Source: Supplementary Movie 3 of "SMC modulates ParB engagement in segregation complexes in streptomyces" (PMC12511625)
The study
The authors label ParB in the filamentous, spore-forming bacterium Streptomyces venezuelae and compare strains with and without SMC, using time-lapse imaging, single-molecule tracking, photobleaching, DNA-binding and enzyme assays.

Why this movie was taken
It shows sporogenic development of a strain lacking smc (Δsmc ΔparAB pnat parAB-HT, KP007); Movie 2 is the control with SMC. Single overlay panel: red, ParB-HaloTag with a fluorescent HaloTag ligand (Janelia Fluor 549 in the legend; the methods name TMR for time-lapse); green, NADA, a fluorescent D-amino acid that labels peptidoglycan and is used to mark septa; grey, phase contrast. Cells grow in a microfluidic chamber at 30 °C. The printed clock runs from -60 to 225 min over 20 frames (about 15 min apart); time 0 is when the sporogenic hypha stops growing. The bar is probably 1 µm, as in the matching figure, but this is not stated for the movie.

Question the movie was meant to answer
In a hypha without SMC, how do the ParB-HaloTag and cell wall signals change in position and timing relative to growth?

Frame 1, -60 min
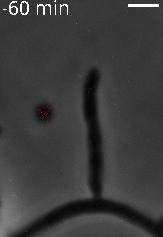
A young hypha of *Streptomyces venezuelae* stands as a side branch on an older, curved hypha, and the clock places it an hour before it stops growing. Streptomyces hyphae extend at the tip, where new wall is inserted, and share many chromosome copies in one long compartment. In sporulating wild-type hyphae, ParB loads at *parS* sites near each replication origin and spreads onto neighbouring DNA as CTP-dependent clamps. ParA helps space these complexes, and ParB recruits SMC, which compacts the chromosomes and aligns their arms. FtsZ ladders then direct regularly spaced septa that enclose single genomes in prespores. This strain lacks SMC, so the movie asks whether ParB complexes still assemble, space out and coordinate with growth arrest and septation.

For now the branch looks vegetative or early sporogenic: it is a slender, continuous filament about four bar lengths long, with no resolved ParB-HaloTag foci and no NADA-marked septa. ParB is probably too scarce or too diffuse to detect at this display setting, rather than absent. The only clear signal in the ParB channel lies on a separate round body beside the hypha, possibly a spore or dye-binding debris, so it says nothing about segregation in this branch.

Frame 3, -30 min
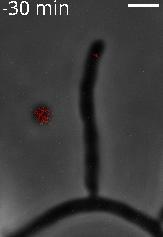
The branch is still extending at its tip, so it has not yet switched from growth to septation. It lengthens from about four to five bar lengths in 30 minutes, perhaps slightly less in the second half. The older segment keeps its shape while new length appears at the free end, as expected if polar DivIVA complexes direct wall insertion there.

A faint ParB-HaloTag cluster is now detectable about half a bar length behind the tip. In vegetative hyphae of *S. coelicolor*, the leading ParB–origin complex follows the tip and depends on ParA there (PMC5157956), but tip-associated ParA was not seen in *S. venezuelae*, where ParA spreads along the sporogenic hypha (PMC4852455). The cluster could be a leading origin complex, which would mean ParB can gather near the tip without SMC, but one weak signal in one frame needs confirmation. No regular ParB array or NADA-marked septum is visible.

The separate round body steadily gains ParB-channel signal, about threefold in these 30 minutes, which could reflect rising tagged ParB or ligand uptake; its identity remains uncertain.

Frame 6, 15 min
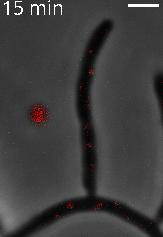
The branch stops extending just as ParB begins to gather along it as a row of complexes. Its tip advances about 0.4 bar length from -30 to -15 min, then less, and barely at all after 0 min, so polar wall growth slows before it halts. At -15 min only weak traces of ParB-HaloTag are visible, none near the tip. By 0 min several foci have appeared, the brightest a broad patch near the branch base, which is gone 15 minutes later. By 15 min about seven faint foci lie roughly 0.6 to 0.7 bar length apart, leaving about one bar length behind the tip without clear foci. ParB can therefore cluster and space out without SMC, probably by loading at *parS* and being positioned by ParA, which in wild-type *S. venezuelae* starts to accumulate nearly an hour before growth stops (PMC4852455). The parent hypha also gains foci, and the separate round body keeps brightening to 0 min, so increased ligand labelling could contribute too.

The weakness of the foci could reflect little ParB so far or looser complexes. No NADA-marked septa are visible, so growth arrest precedes detectable septation.

The tip-proximal cluster of -30 min did not persist, so it is not evidence for a tip-following complex.

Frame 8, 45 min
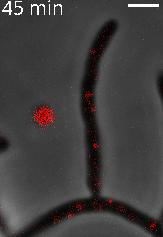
The branch has stayed arrested for 45 minutes and keeps building ParB complexes at several of the sites where they first appeared, without starting detectable septation. Several ParB-HaloTag foci sharpen by 30 min, and a compact one returns near the branch base, close to where the bright patch stood at growth arrest. By 45 min only about four stand out, while weaker signal fills the stretches between them, including toward the tip. Sites about 1.9, 3.5 and 5 bar lengths above the parent keep their places, so some origins are probably being held there while the amount of ParB gathered at each fluctuates. Foci in the outer half lie 0.5 to 0.75 bar length apart, but the basal half has gaps of more than one, so the row is not evenly filled.

The haze suggests ParB is accumulating faster than it is concentrated at *parS*. Clamps spreading or sliding off DNA that SMC has not compacted could contribute, but noise could look the same. The parent hypha also gains foci, and the separate round body doubles its signal while the branch triples, so part of the rise may be ligand labelling rather than more ParB. No NADA-marked septa are visible, so cross-wall synthesis still lags behind growth arrest and ParB assembly.

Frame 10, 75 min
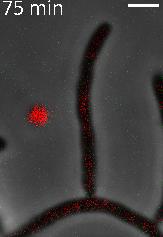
The arrested branch loses its distinct ParB complexes over these 30 minutes, though it does not lose its ParB: total signal along it rises slightly. At 60 min the foci in its outer half are still near their earlier sites and a basal focus remains, while the sharp one two bar lengths above the parent gives way to weaker patches on either side. By 75 min nearly all are replaced by grainy ParB-HaloTag signal along the branch, with broad concentrations remaining near mid-branch, about one bar length behind the tip and in the basal part.

The spread continues a loss of contrast between foci and the stretches between them that has been under way since 15 min. Clamps sliding away from *parS* faster than new ones load, or origins moving within uncompacted DNA, could produce it, and ParB-channel signal filling in between sites would add to it. The parent hypha's foci blur at the same time, but the outlines of the hyphae stay sharp, so a focus shift is less likely. Blurring is not special to this strain: in the control movie with SMC the row also softens, though its foci stay distinct to about 75 to 90 min. The outer sites stay near their earlier places, so the idea that origins are held is weaker mainly for the basal half.

The branch does not lengthen, and no NADA-marked cross-wall is visible 75 minutes after arrest.

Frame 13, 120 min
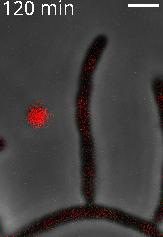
The arrested branch still holds its ParB in loose, broad patches 120 minutes after it stopped growing, and it does not rebuild the row of compact complexes seen earlier. The spread at 75 min was therefore not a one-frame lapse. ParB-HaloTag signal stays grainy, but concentrations recur at three places: about one bar length behind the tip, near mid-branch, and a little over one bar length above the parent. The mid-branch one is the strongest; it tightens into a compact cluster at 105 min and is broad again at 120 min. It and the outer patch lie where foci stood from 30 to 60 min, which suggests that some origin regions stay roughly in place while ParB is only loosely gathered around them. Uncompacted DNA without SMC could contribute, as could ParB clamps turning over faster than they reload. The parent hypha's signal is also diffuse, while the outlines of the hyphae remain sharp, so loosening of the complexes or weak labelling is likelier than lasting defocus.

The branch's length is essentially unchanged; its tip moves because branch and parent shift together by about a quarter bar length, probably passively. NADA shows at most faint specks and no cross-bands, so septation is still not detectable.

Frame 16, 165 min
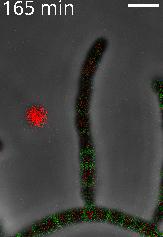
The branch now shows cross-walls, first resolved about 150 minutes after growth stopped and clearest in its basal half. NADA stays at trace level through 135 min, then appears within one 15-minute step as bands across the hypha, roughly half a bar length apart, that sharpen by 165 min. The outer half shows only faint, patchy NADA, so septation is uneven so far; tilt or focus could exaggerate the difference.

The bands probably mark wall synthesis guided by FtsZ rings. In the paper's FtsZ-YPet movie of a strain without SMC, rings with the same half-bar spacing form within 10 to 30 minutes of arrest, so the division sites here were probably chosen long before NADA revealed them. Weak ParB-HaloTag patches lie between several bands, including the recurring basal one, suggesting that septa form between origin regions even without SMC or compact ParB foci. Whether each compartment receives a whole chromosome cannot be judged, because DNA is unlabelled. ParB signal falls by about a quarter along the whole branch as NADA appears, but so, at 150 min, does the separate round body, so much of that drop need not be biological.

The parent hypha gains NADA in the same step and alternating ParB patches, so it is probably sporulating too, rather than serving only as an older vegetative support.

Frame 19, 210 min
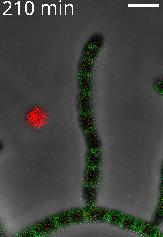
The branch now carries cross-wall bands along most of its length, as expected if it is being divided into prespore-sized compartments without SMC. Through 195 min only the basal half shows clear NADA bands and the outer half little more than specks. By 210 min the outer half is banded too, at roughly 0.5 bar length but unevenly. A wider gap of about 0.7 bar length remains at the mid-branch bend, where NADA was already missing from 150 min, and the last stretch at the tip, under half a bar length, is about the size of one compartment. FtsZ rings probably guide this wall synthesis.

The outer NADA nearly triples within one 15-minute step, just as the branch bends and the basal and parent NADA also brighten by about 40 to 60%. Wall synthesis may have spread outward, but part of the outer half may simply have come into focus, so a base-first order is uncertain.

The recurring basal ParB-HaloTag patch lasts until 195 min, then dims; by 210 min only weak ParB signal remains between bands. The branch loses over a third of its ParB signal in this step while the separate round body loses about a tenth, so bleaching alone is unlikely. ParB complexes may be dispersing as compartments close, or the bending branch may have carried them partly out of focus.

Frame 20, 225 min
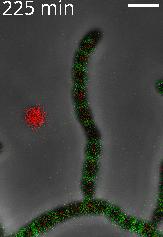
The branch keeps its cross-walls but does not visibly mature into separate spores by the end of the movie. Basal NADA bands persist about half a bar length apart, although softer than at 210 min, and outer bands remain uneven. The branch bends further without lengthening as the parent hypha also buckles, and no regular constrictions or rounded prespores appear. The stretch at the mid-branch bend still lacks clear NADA; it may be a longer compartment or a tilted, defocused segment.

Small, weak ParB-HaloTag patches lie between several bands, most clearly in the outer half. This weakens the suggestion that ParB disperses as compartments close: some probably stays near origins.

Without SMC, then, this hypha stops growing, gathers ParB transiently and weakly, and shows cross-walls from about 150 minutes after arrest. In the control hypha with SMC, ParB foci are bright an hour before arrest, form a similarly spaced row that stays distinct until about 75 to 90 min, and NADA bands appear at about 135 to 150 min, then become strong and regular with a scalloped outline. The clearest contrast is therefore weaker, shorter-lived ParB clustering and weaker, less even NADA banding, not a marked delay in septation, and it rests on one hypha each.

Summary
A sporulating *Streptomyces* hypha must stop tip growth, sort many chromosomes and divide its shared compartment. ParB normally marks origins by loading at *parS*, ParA helps space the complexes, SMC compacts the DNA, and FtsZ guides the septa. Here SMC is missing. The branch extends from about four bar lengths at -60 min and slows to a halt around 0 min, near six. ParB-HaloTag complexes appear as growth stops, with about seven faint foci 0.6 to 0.7 bar length apart at 15 min. They fluctuate, lose contrast, and by 75 min give way to grainy signal with broad patches that recur in three places. NADA stays at trace level through 135 min, forms bands about half a bar length apart in the basal half by 150 to 165 min, and is clear in the outer half from 210 min. At 225 min weak ParB patches lie between several bands, but no rounded spores have formed. ParB clustering and septation can therefore occur without SMC, although the bands do not prove that septa closed. Lengths are in bar units: if the bar were 1 µm, septa would lie only 0.5 µm apart, whereas Z-rings in *smc* mutants are often more than 1.3 µm apart (PMC8410768), so the bar may be longer.

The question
The movie answers this partly. ParB-HaloTag is almost undetectable during growth (-60 min), forms a spaced but faint row around arrest (0 to 45 min), then becomes diffuse (75 to 120 min). NADA bands are visible from about 150 minutes after arrest, first in the basal half and later in the outer half (210 to 225 min), often alternating with weak ParB patches. The order of growth arrest, ParB clustering and visible cross-walls is clear. In the control hypha with SMC, bright ParB foci are present from -60 min, stand in a row of similar spacing that stays distinct until about 75 to 90 min, and NADA bands appear at about 135 to 150 min and become stronger and more regular. The difference lies in how early, strongly and long ParB gathers, rather than in its spacing or in a long delay of septation. Caution remains: there is one hypha per strain, display scaling may differ, the ParB-channel rise to 60 min is shared by a separate round body, and NADA rises in abrupt steps in branch and parent together. The direction of septation is therefore uncertain, and NADA probably lags the Z-rings, which form within 10 to 30 minutes of arrest in the paper's FtsZ movie of an *smc* mutant.

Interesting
1. The parent hypha gains ParB foci (0 to 15 min), loses their sharpness (75 min) and gains NADA (150 min) in step with the branch. Both may share a developmental signal or cytoplasm; shared focus and labelling are alternatives. Confidence is moderate for the septation timing and low for ParB. A sporulation-promoter reporter with z-stacks of many branch–parent pairs would test this.

2. The branch bends at a mid-branch stretch lacking clear NADA (210 to 225 min). This gap, about 0.7 rather than 0.5 bar length, is present from 150 min, before the bending. It could be a somewhat longer compartment with a more flexible wall, or a tilted segment. Confidence is low. FtsZ, membrane and DNA labels in z-stacks would distinguish these.

3. Some ParB concentrations outlast the compact foci: patches near mid-branch and about one bar length behind the tip stay within a fraction of a bar length of where foci stood at 30 to 60 min until 195 min. Origins may stay anchored while ParB around them loosens. Confidence is moderate for the pattern and low for the cause. An origin label beside ParB, with and without SMC and ParA, would test it. The ParB-free stretch at the tip at 15 min is not lasting: weak ParB reaches it later and it gains NADA bands, leaving an end about one compartment long.

